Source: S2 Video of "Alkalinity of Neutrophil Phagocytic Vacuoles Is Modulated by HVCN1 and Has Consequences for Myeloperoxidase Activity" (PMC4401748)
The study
The authors use the ratiometric pH dye SNARF to follow pH in single phagocytic vacuoles and in the cytosol of human and mouse neutrophils as they engulf particles, and ask how the NADPH oxidase and the HVCN1 proton channel affect it.

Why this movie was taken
It tests the effect of 5 μM DPI, an oxidase inhibitor, added during the time course. Normal human blood neutrophils on coated coverslips at 37°C are given opsonised, heat-killed Candida. In this protocol the cytosol and the Candida are both SNARF-labelled. Single-panel confocal view, 63× oil; excitation 555 nm, emission collected at 560–600 nm and above 610 nm. The ratio (>610 / 560–600) rises with pH, so redder means more alkaline; the exact display colours are not stated. Methods give one image per minute for 30–60 min; no clock or scale bar is visible in the frames supplied, and the time of DPI addition is not stated.

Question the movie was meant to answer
Does the SNARF colour of Candida or cytosol change over time, and does it differ before and after DPI?

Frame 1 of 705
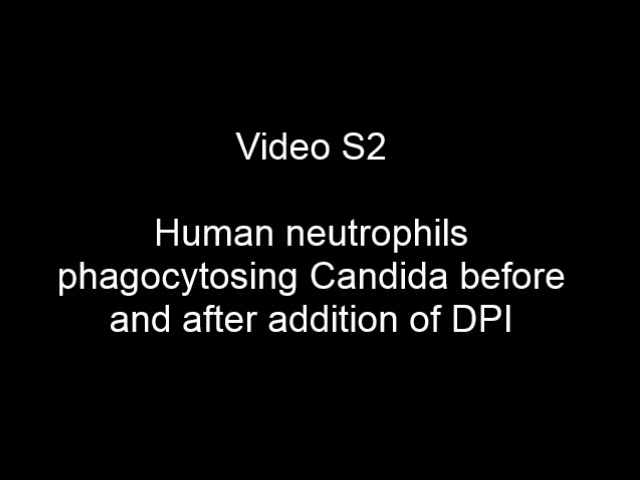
Human neutrophils engulf opsonised yeast by wrapping actin-driven membrane around it, guided by Fc and complement receptors, and sealing it in a tight phagocytic vacuole. In neutrophils generally, the NADPH oxidase then assembles on the vacuole membrane and passes electrons from cytosolic NADPH to oxygen inside, making superoxide. This leaves protons behind in the cytosol, while superoxide and its products consume protons in the vacuole. Charge must be balanced, largely by protons returning through HVCN1; other ions can carry the remainder. Vacuolar pH therefore reflects a contest between proton consumption by the oxidase reaction and proton delivery by HVCN1, granule contents and V-ATPase pumping.

SNARF on the Candida reports pH around each yeast, and SNARF in the cytosol reports the neutrophil's own pH; a higher ratio means more alkaline. Because the Candida are heat-killed, they should add no metabolism or growth of their own. DPI blocks flavoenzymes, including the oxidase, so adding it midway asks whether vacuolar pH depends on continuing electron transport. DPI also hits mitochondrial and other flavoproteins, so it is not perfectly specific.

Only the title card is shown, so no cell, uptake event or pH state can be judged yet.

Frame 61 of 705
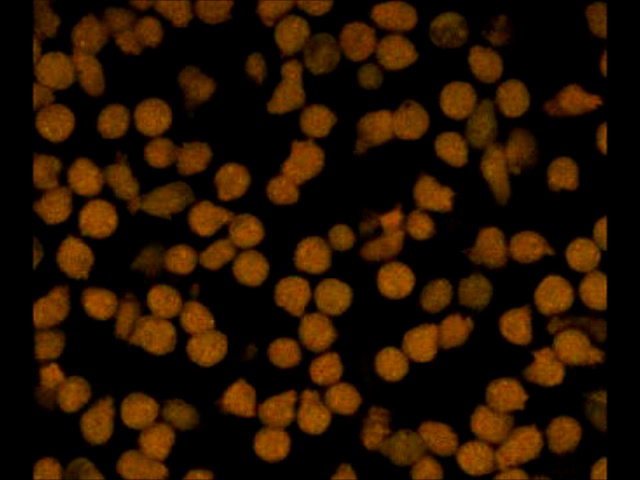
The neutrophils appear to be at their baseline before phagocytosis. SNARF fills each cell almost evenly, and most share a similar ratio, so their cytosols are probably at similar pH. In resting neutrophils generally, Na⁺/H⁺ exchange and bicarbonate transport hold this near neutral, though the ratio cannot be turned into a pH value here. No distinct labelled Candida or vacuole is evident, so there is not yet a visible target to trigger oxidase assembly on a phagosome.

Many cells are still round, while others are elongated or extend pointed edges. These have probably begun actin-driven spreading or polarisation on the coated glass, which can happen without yeast.

A minority of cells are dimmer with a lower ratio. Their cytosol may be more acidic, but poor dye loading, dye leakage from damaged cells or a different cell type could also explain this. This field provides the cytosolic reference for judging later changes.

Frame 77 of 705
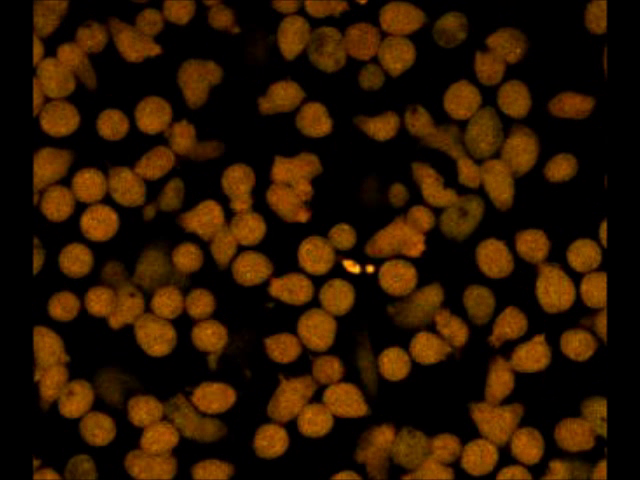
The first Candida have now reached the neutrophils but have not been engulfed: two small, intensely labelled bodies lie in the gap between round cells, with no cytosol around them. Their SNARF should therefore report the pH of the medium, giving an outside reference for yeast that later enter vacuoles. Their brightness probably reflects dense dye labelling rather than pH, and it may compress the displayed ratio.

Neutrophils right beside the yeast remain mostly round, with no clear phagocytic cup. Elsewhere, many cells have moved or changed shape, sending out blunt lobes or tapering, while others have barely shifted. This strengthens the earlier reading of actin-driven spreading and crawling on the coated glass. The movement shows no obvious direction toward the Candida, so it is probably not yet a response to them.

The cytosolic ratio is broadly unchanged, as expected if no phagosomal oxidase is yet loading the cytosol with protons.

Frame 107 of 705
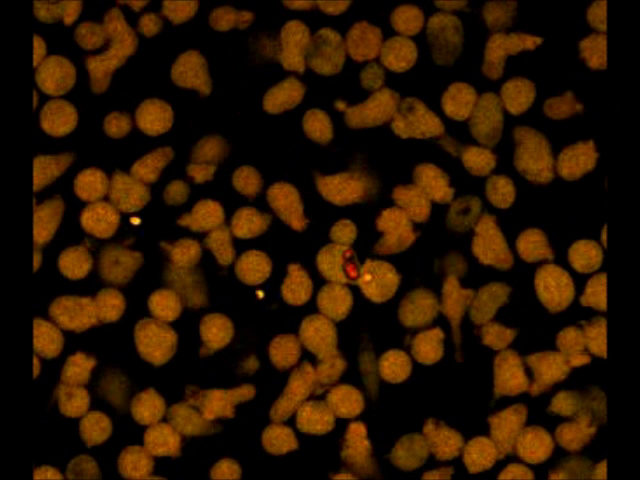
The neutrophil on one side of the yeast has engulfed it, and the vacuole has then apparently turned alkaline. The cell first pushed a lobe around the Candida while its SNARF ratio still matched the medium. Now two labelled bodies, perhaps a budded yeast or two Candida, sit inside the cell with a much higher ratio. A dark, unlabelled rim separates them from the cytosol, as expected of a vacuole.

Candida still outside other neutrophils keep the original ratio, so trapped medium alone cannot explain the rise. Most likely the oxidase is delivering electrons and superoxide products are consuming protons faster than HVCN1 and granules replace them. Oxidative damage to the dye could contribute.

The host cytosol looks slightly lower in ratio than many neighbours, consistent with protons left behind by NADPH oxidation, but the difference is small. The neutrophil opposite now holds a small yeast at its edge, whose ratio has not clearly risen; its uptake is probably earlier or incomplete.

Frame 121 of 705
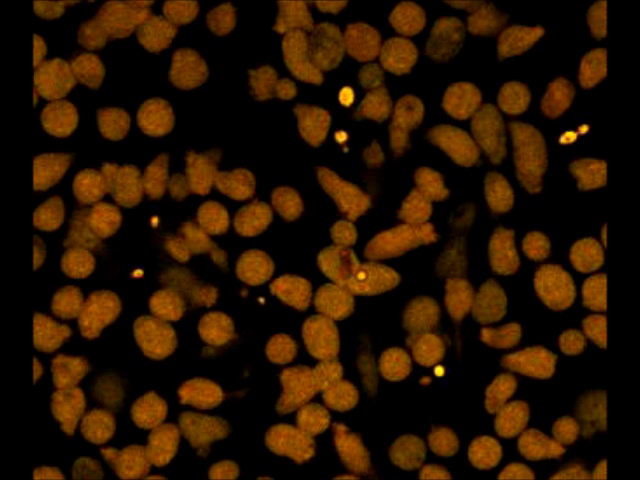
The first vacuole stays alkaline as far as it can be read: its two Candida keep a high SNARF ratio but are much dimmer, and the vacuole outline has blurred with them. A pH change alone would mainly redistribute emission between the two bands. The yeast has most likely tilted or moved out of the confocal plane within this single imaging step. Dye bleached by oxidants, such as HOCl made by myeloperoxidase from oxidase-derived H₂O₂, could add to the loss. The faint signal also makes this ratio less reliable.

The lagging yeast now sits at the junction of the two neutrophils, apparently inside the near end of the neighbour. A thin dark, reddish rim surrounds it, suggesting a vacuole that is closed or nearly so, although which cell will keep it is not certain. Its core still matches extracellular Candida, so any strong alkalinisation lags contact; the oxidase may still be assembling there, or the cup may not be sealed. The neighbour has also elongated, showing that it can remodel its actin while handling a particle.

More Candida have settled between cells with the original ratio, keeping the outside reference valid. Most neutrophils keep crawling, with little change in cytosolic ratio.

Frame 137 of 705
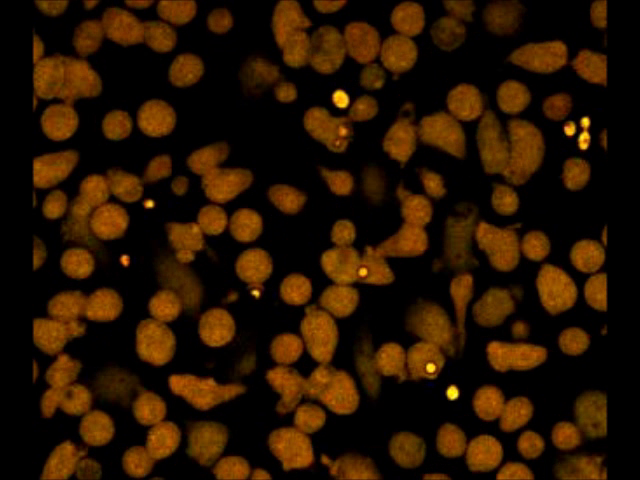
Phagocytosis is spreading to more neutrophils, and their vacuoles are not changing in step. The neutrophil next to the budded or paired Candida has engulfed it: both bodies now sit in its lobed end, with darker surrounds and a somewhat higher SNARF ratio than before uptake. This probably marks early alkalinisation as the oxidase starts consuming vacuolar protons. The shift is modest, though, and one small particle outside any cell also looks redder.

A second neutrophil now encloses a yeast within a thin rim, but that yeast keeps the extracellular ratio. The yeast engulfed earlier in the central pair also still does, so containment alone does not raise the ratio. Oxidase assembly may lag there, proton supply may match consumption, or the vacuole may not be sealed.

The first alkaline vacuole is no longer visible; dye loss or movement out of the confocal plane could explain this. Most cytosols keep a similar ratio as cells continue changing shape.

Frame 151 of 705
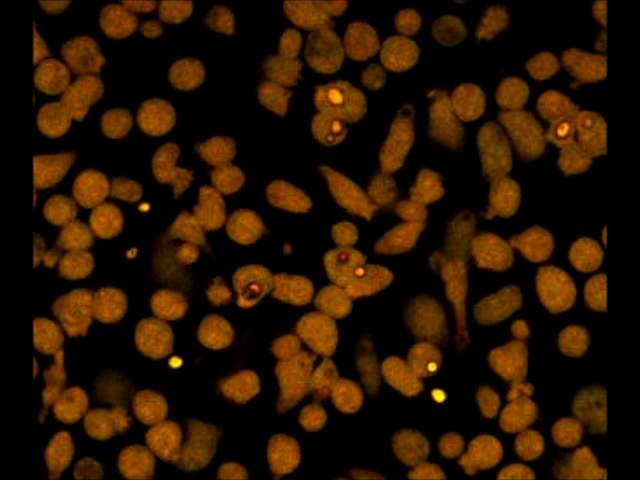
Phagocytosis has accelerated, and alkalinisation now follows uptake in most of the newly loaded neutrophils. The yeast beside the lobed cell, the one at the edge of a round cell, and at least two of the Candida cluster have all been engulfed. They lie within dark or reddish rims and show a higher SNARF ratio than before uptake. The neutrophils now crowding the cluster may have been recruited by chemoattractants, but random crawling could also have brought them.

In the central pair, the lagging yeast has finally shifted upward in ratio, so its delay probably reflected late sealing or oxidase assembly. Its neighbour's strongly alkaline vacuole is visible again, so its disappearance was probably due mainly to movement out of focus rather than complete dye loss.

Free Candida nearby keep the original ratio, as does one enclosed yeast. Several phagocytosing cells have a slightly lower cytosolic ratio than most neighbours, consistent with protons left by NADPH oxidation outpacing removal. Active alkalinisation gives no sign of oxidase inhibition yet.

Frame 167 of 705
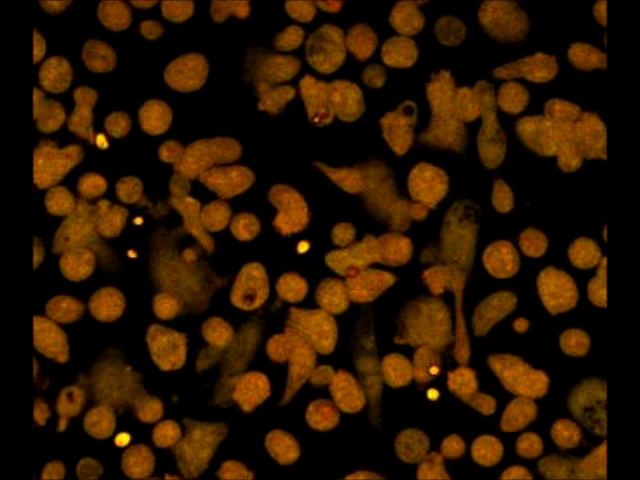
The engulfed Candida remain in alkaline vacuoles where they can be seen, but most lose their signal together. The neutrophil holding two bodies shows a dark vacuole with only a faint high-ratio remnant, while in the crowded cluster both yeast and vacuole vanish. Many neutrophils look spread at the same time, so the optical plane has probably shifted across the field. Oxidant destruction of the dye, for instance by HOCl, remains possible in single vacuoles but is not needed to explain the general fading.

The yeast at the edge of a small round neutrophil was enclosed earlier while keeping the extracellular ratio; it now has a slightly higher ratio and a reddish rim, consistent with early alkalinisation. The free Candida beside it stays unchanged, so the shift is not a general display change.

Many neutrophils have crawled, spread or stretched into long processes, and one now touches a Candida. Cytosolic ratios show no clear general shift. Fading without a fall in vacuolar ratio is not evidence of oxidase inhibition by DPI.

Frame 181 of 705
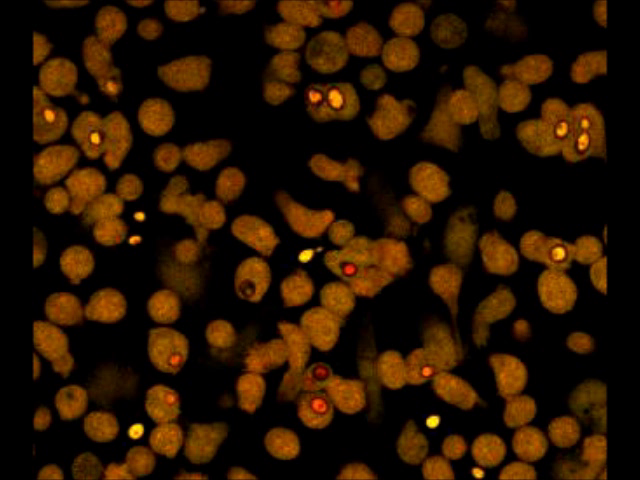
The neutrophils are still alkalinising their vacuoles, and most of the yeast that had faded are bright again. The two Candida in one cell and the three in the crowded cluster now lie in clear dark-rimmed vacuoles, so their dimming was mostly focus or movement. One vacuole still holds only a faint remnant, so dye destruction remains possible there.

The vacuoles differ widely. The yeast of the central pair and several others are strongly alkaline, and the one in the small round cell has clearly risen while the free yeast beside it has not. That yeast kept the extracellular ratio for at least two images after enclosure, so its alkalinisation is gradual rather than immediate. Others, including a Candida newly engulfed by the neutrophil that was touching it, remain nearer the extracellular ratio. Time since sealing may explain part of this spread, with local oxidase activity and HVCN1 proton supply probably setting the rest.

Cytosol in several loaded cells looks slightly lower in ratio, consistent with protons left by NADPH oxidation. Nothing yet suggests DPI inhibition.

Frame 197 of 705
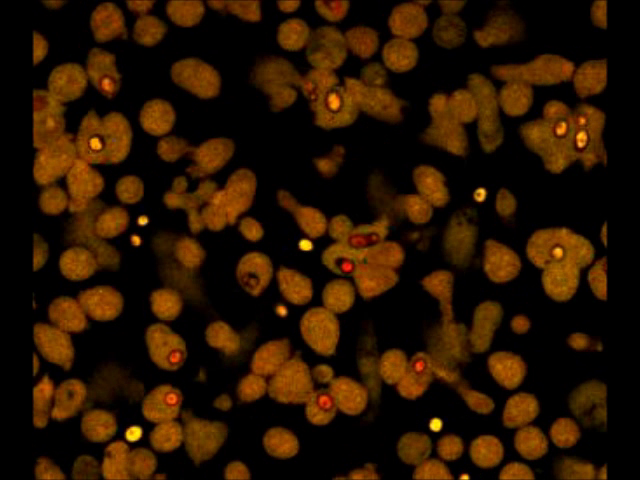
The neutrophils are still driving recently loaded vacuoles alkaline. The yeast near the tip of an elongated cell has shifted from near the extracellular ratio to a clearly higher one. The yeast beside a tapering neutrophil has gone much further: its displayed ratio, about 1.2 just after enclosure, is now about 3.6, so full alkalinisation there took several images. Most free Candida keep the original ratio, though a few small ones look redder, so modest shifts need caution. Other engulfed yeast, including those in the crowded cluster, have stayed at intermediate ratios; oxidase activity and proton supply probably differ between vacuoles.

In the central group, an elongated vacuole with two high-ratio bodies is in view, probably the first one returning to focus. The yeast that had lagged at the cell junction now lies in a second vacuole beside a dark space, enclosed by the same neutrophil's cytosol. That space may be a vacuole swelling with fluid or tilting into the plane.

This doubly loaded cell has a lower cytosolic ratio than adjacent unloaded cells, strengthening the case for protons left by NADPH oxidation. Nothing yet indicates DPI inhibition.

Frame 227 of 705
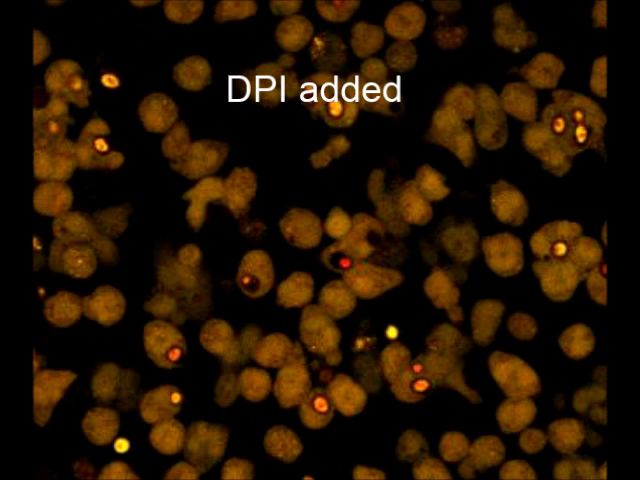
DPI has now been added, and most strongly alkaline vacuoles begin losing alkalinity within one image. If electron transport stops, superoxide products stop consuming protons, while granule acid and V-ATPase pumping can still lower vacuolar pH. In three neutrophils the yeast ratio, which was at or near its highest in the image before, drops from about 3.6 to between 2.0 and 2.8. The yeast in the central group remains strongly alkaline, so the response is not uniform. A fourth vacuole was already falling before the DPI label appeared and cannot be credited to the drug. Free Candida keep their original ratio.

One neutrophil with a high-ratio yeast near its tip has disappeared, probably lysed or detached during the addition. A bare yeast, apparently the same one, lies where it was and now matches free Candida. Its high ratio therefore probably reported vacuolar pH rather than altered dye.

The cytosolic ratio falls by roughly 8% across the field, even in neutrophils without visible yeast. Halting vacuolar oxidase should relieve cytosolic acid production, so this probably reflects an off-target DPI effect or a disturbance from the addition, such as a focus change. The elongated vacuole has lost its visible yeast, leaving a dark space.

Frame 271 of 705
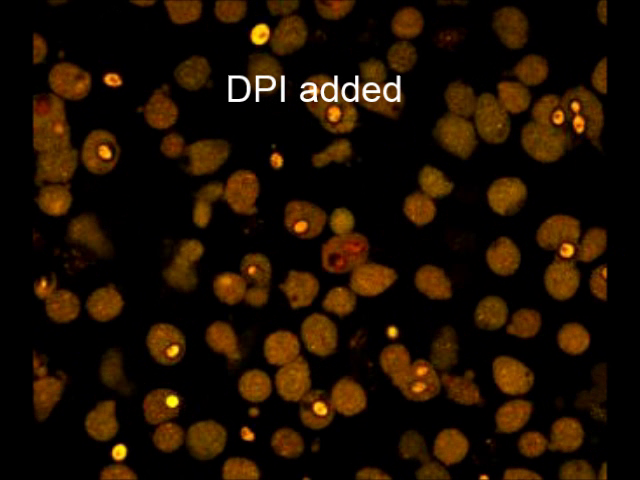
DPI now seems to be doing what oxidase block predicts, in both vacuole and cytosol. The three vacuoles that began to fall at addition have dropped from a displayed ratio near 3.6 to about 1.2–1.6, mostly within two images, and the paired vacuole falls too. Free Candida did not fall with them, and some look slightly higher, so a display shift cannot explain this. With proton consumption ended, granule acid, V-ATPase or proton leak probably pulls pH down. A yeast in the central neutrophil's neighbour comes back into view at a high ratio, then falls.

The central neutrophil is an exception twice over. Both its vacuoles keep faint high-ratio remnants, through slow re-acidification or damaged dye. Its cytosol, lower in ratio than its neighbours' before DPI, climbs clearly above theirs. This fits an end to oxidase-generated acid while proton export continues; diffuse vacuolar glow could add to the rise. More alkaline cytosol has also been reported in human neutrophils given Candida with DPI [PMC5564471].

Other cytosols move back up from the earlier field-wide dip, including cells without visible yeast, so that dip was temporary. Many neutrophils have rounded up, perhaps from DPI's wider effects.

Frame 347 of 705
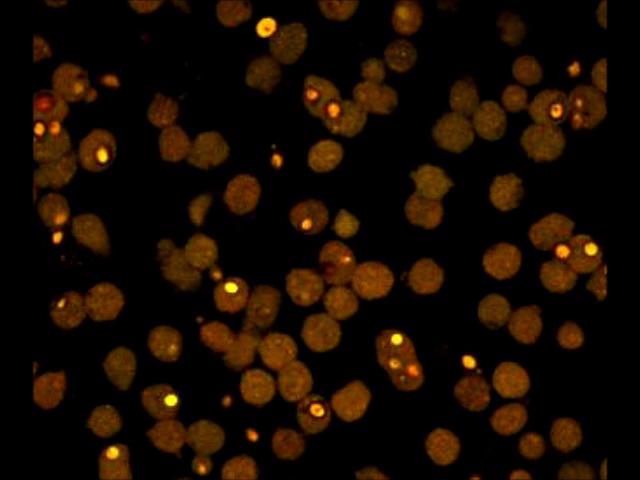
The neutrophils can still engulf Candida after DPI, but the new vacuoles no longer turn alkaline. One neutrophil drew in a free yeast and pulled it into its lobe. That yeast keeps the very low ratio it already had outside; its signal is saturated, so it shows no alkalinisation but cannot show acidification. Two other neutrophils hold similar low-ratio yeast. Before DPI, many newly engulfed yeast rose within a similar interval. Uptake relies on receptors and actin rather than the oxidase; without superoxide consuming protons, granule acid and V-ATPase probably keep these vacuoles neutral or acidic.

Older yeast in the same elongated neutrophil remain higher in ratio. A large vacuole in a neutrophil at the field margin is still strongly alkaline, so vacuoles loaded before DPI can recover slowly. In the central neutrophil one remnant has fallen partway. Its cytosol is still more alkaline than its neighbours' but is easing back.

Elsewhere a faintly labelled neutrophil shows a budded yeast in a dark rim, then its cytosol vanishes and the yeast is left bare, through lysis, detachment or movement out of focus.

Most neutrophils are now round. Across the field the cytosolic ratio has returned to, or slightly above, its level before DPI.

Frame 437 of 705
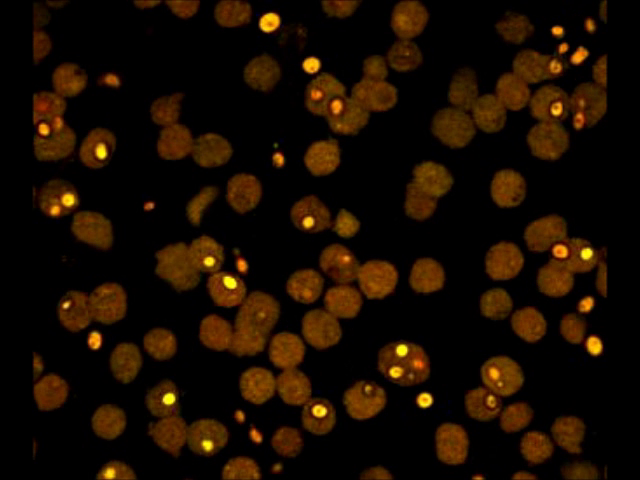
The neutrophils keep engulfing Candida without alkalinising the new vacuoles, strengthening the case that the earlier rise needed DPI-sensitive electron transport. One neutrophil pushed a blunt lobe toward a budded yeast, apparently the one left bare when the faint cell around it vanished, drew it in and rounded up around it. Actin-driven uptake, and clearance of a particle another cell has lost, therefore still work. The yeast dims and looks redder at contact, probably because it is partly out of focus. It then dips in ratio and ends close to its value while free, so neither lasting alkalinisation nor clear acidification is shown. A darker rim outlines its vacuole. The adjoining neutrophil also took in a yeast, and several others hold low-ratio Candida. Free yeast vary in ratio, so these vacuoles may be near neutral or mildly acidic.

The elongated cell has rounded up around all its yeast, so they share one host. One yeast there has fallen in ratio while another stays high, and the large vacuole at the field margin is still clearly alkaline. Recovery thus differs even within one cytosol, through residual alkalinity, different V-ATPase or granule proton delivery, or oxidised dye. Cytosolic ratios change little across the field, while the central neutrophil's continues to ease back.

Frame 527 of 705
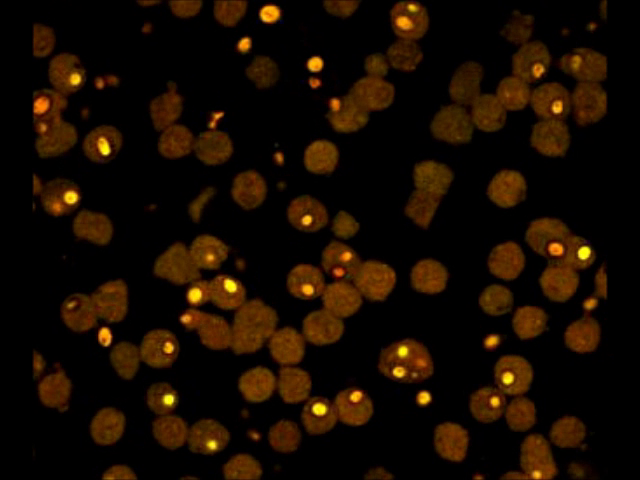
The vacuoles are now moving toward acid as more neutrophils take up Candida. The large vacuole at the field margin, loaded before DPI and strongly alkaline until now, falls from a displayed ratio of about 3.3 to 2.0, so its dye still responds and its pH recovers slowly. In one round neutrophil, a newly visible yeast drifts down to the level of bright free Candida, and among bright yeast generally the engulfed ones now read lower than the free ones. With the oxidase blocked, granule contents and V-ATPase are probably delivering protons unopposed, as reported for human neutrophils with DPI, whose vacuoles reach about pH 6 or less [PMC5564471]. Saturated signal could exaggerate the lowest values here.

Several neutrophils newly show yeast, none strongly alkaline, and another extends a lobe onto a Candida. One yeast in the three-yeast cell keeps a steady high ratio while its signal fades, and a high-ratio body reappears in the central neutrophil.

One neutrophil engulfed a second yeast, then its cytosolic SNARF became patchy and vanished while both Candida stayed in place, so it probably lysed. Neither yeast changes ratio much afterwards; the older one stays high without visible cytosol around it, so oxidised dye or weak signal may explain some lasting high values. Other cytosols show no consistent pH shift.

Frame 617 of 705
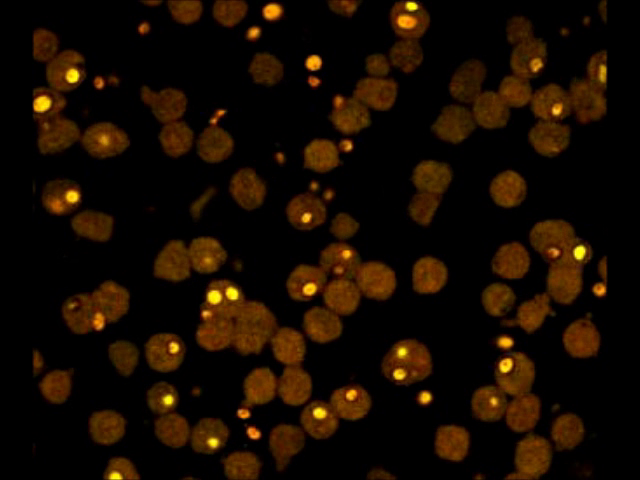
The neutrophils continue to hold vacuoles at low ratio under DPI, and the slowest one now completes its recovery. At the field margin, the large yeast that was alkaline long after DPI shifts progressively from a displayed ratio of about 2.0 to 1.1, below most free Candida. Its dye evidently still responds to pH, so slow proton delivery by granules and V-ATPase, or slow loss of residual alkalinity, is a better explanation there than oxidised dye.

Another neutrophil draws in the yeast at its edge beside one already inside. That yeast was already as low in ratio while outside, and both are saturated, so this uptake shows no alkalinisation but cannot show how fast acidification follows. A smaller yeast on the adjoining neutrophil remains at the cell's edge with a higher ratio. Free Candida themselves vary, so a low value alone does not prove an acid vacuole.

One older yeast near a low-ratio vacuole dims while staying relatively high, so damaged dye remains possible there.

One neutrophil becomes spiky and ragged, perhaps from renewed actin protrusion or early injury, yet keeps its cytosolic dye. Cytosolic ratios show no consistent shift.

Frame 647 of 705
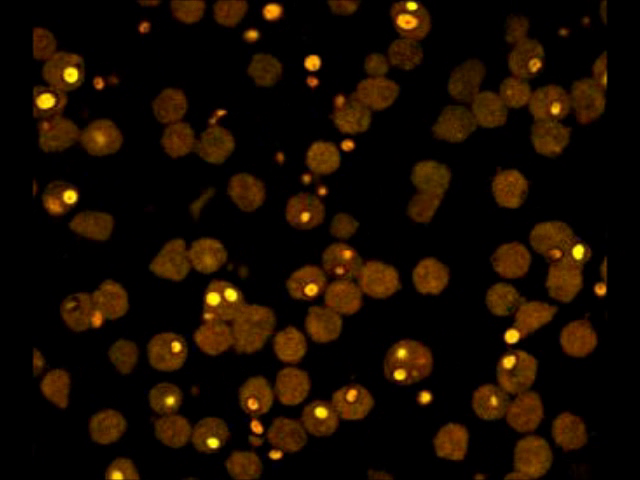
The neutrophils keep taking up Candida without alkalinising them, so DPI still appears to separate uptake from proton consumption. One neutrophil has drawn in the yeast at its edge, and a thin dark, reddish rim now marks a new or closing vacuole. Its SNARF ratio still resembles that of the free Candida beside it, so acidification has not visibly followed yet; granule fusion and V-ATPase delivery may lag sealing. The paired yeast engulfed earlier stay low in ratio, suggesting their acidification is maintained.

The ragged neutrophil has smoothed and now touches a Candida with its tapered end. This favours renewed actin protrusion over the early injury I suggested. That yeast already looks lower in ratio before clear enclosure, so some of these shifts may not report vacuolar acid.

A brief focus shift hid most engulfed yeast, which then returned largely unchanged, so their disappearance was not dye loss or expulsion. Cytosolic ratios show no lasting shift.

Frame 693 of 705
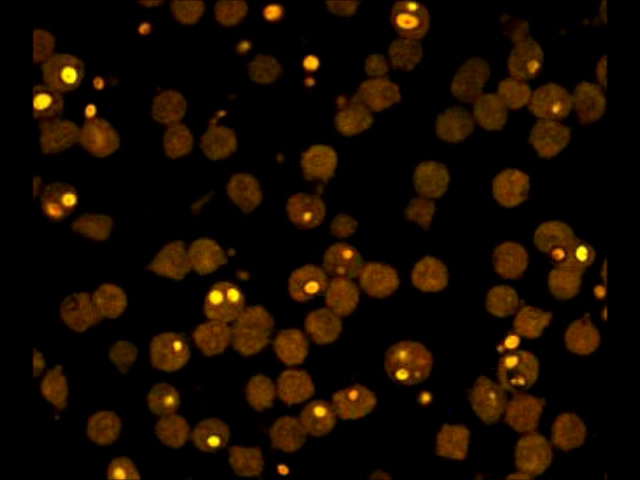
The neutrophils hold their loaded vacuoles steady under DPI: most low-ratio yeast, including the recently engulfed pair, stay low, so acidification appears sustained. A few remain higher in ratio, including one now clearer in a dark, reddish-rimmed vacuole close to a low-ratio yeast. Residual alkalinity or oxidised dye could explain these.

The Candida touched by the tapered neutrophil changes partners. That cell retracts and turns angular, while the loaded neutrophil opposite extends a narrow process to the yeast, so actin protrusion still works. The process then shrinks without enclosing it. The yeast's ratio rises slightly while it is still outside, supporting caution about reading its earlier low ratio as vacuolar acid. In the loaded cell, a dark space with small labelled bodies becomes visible, probably another vacuole entering the plane.

The yeast I described as drawn in with a closing rim fades as the free yeast beside it disappear, so it may have left the plane or detached; sealing there is now less certain. Cytosolic ratios show no consistent shift.

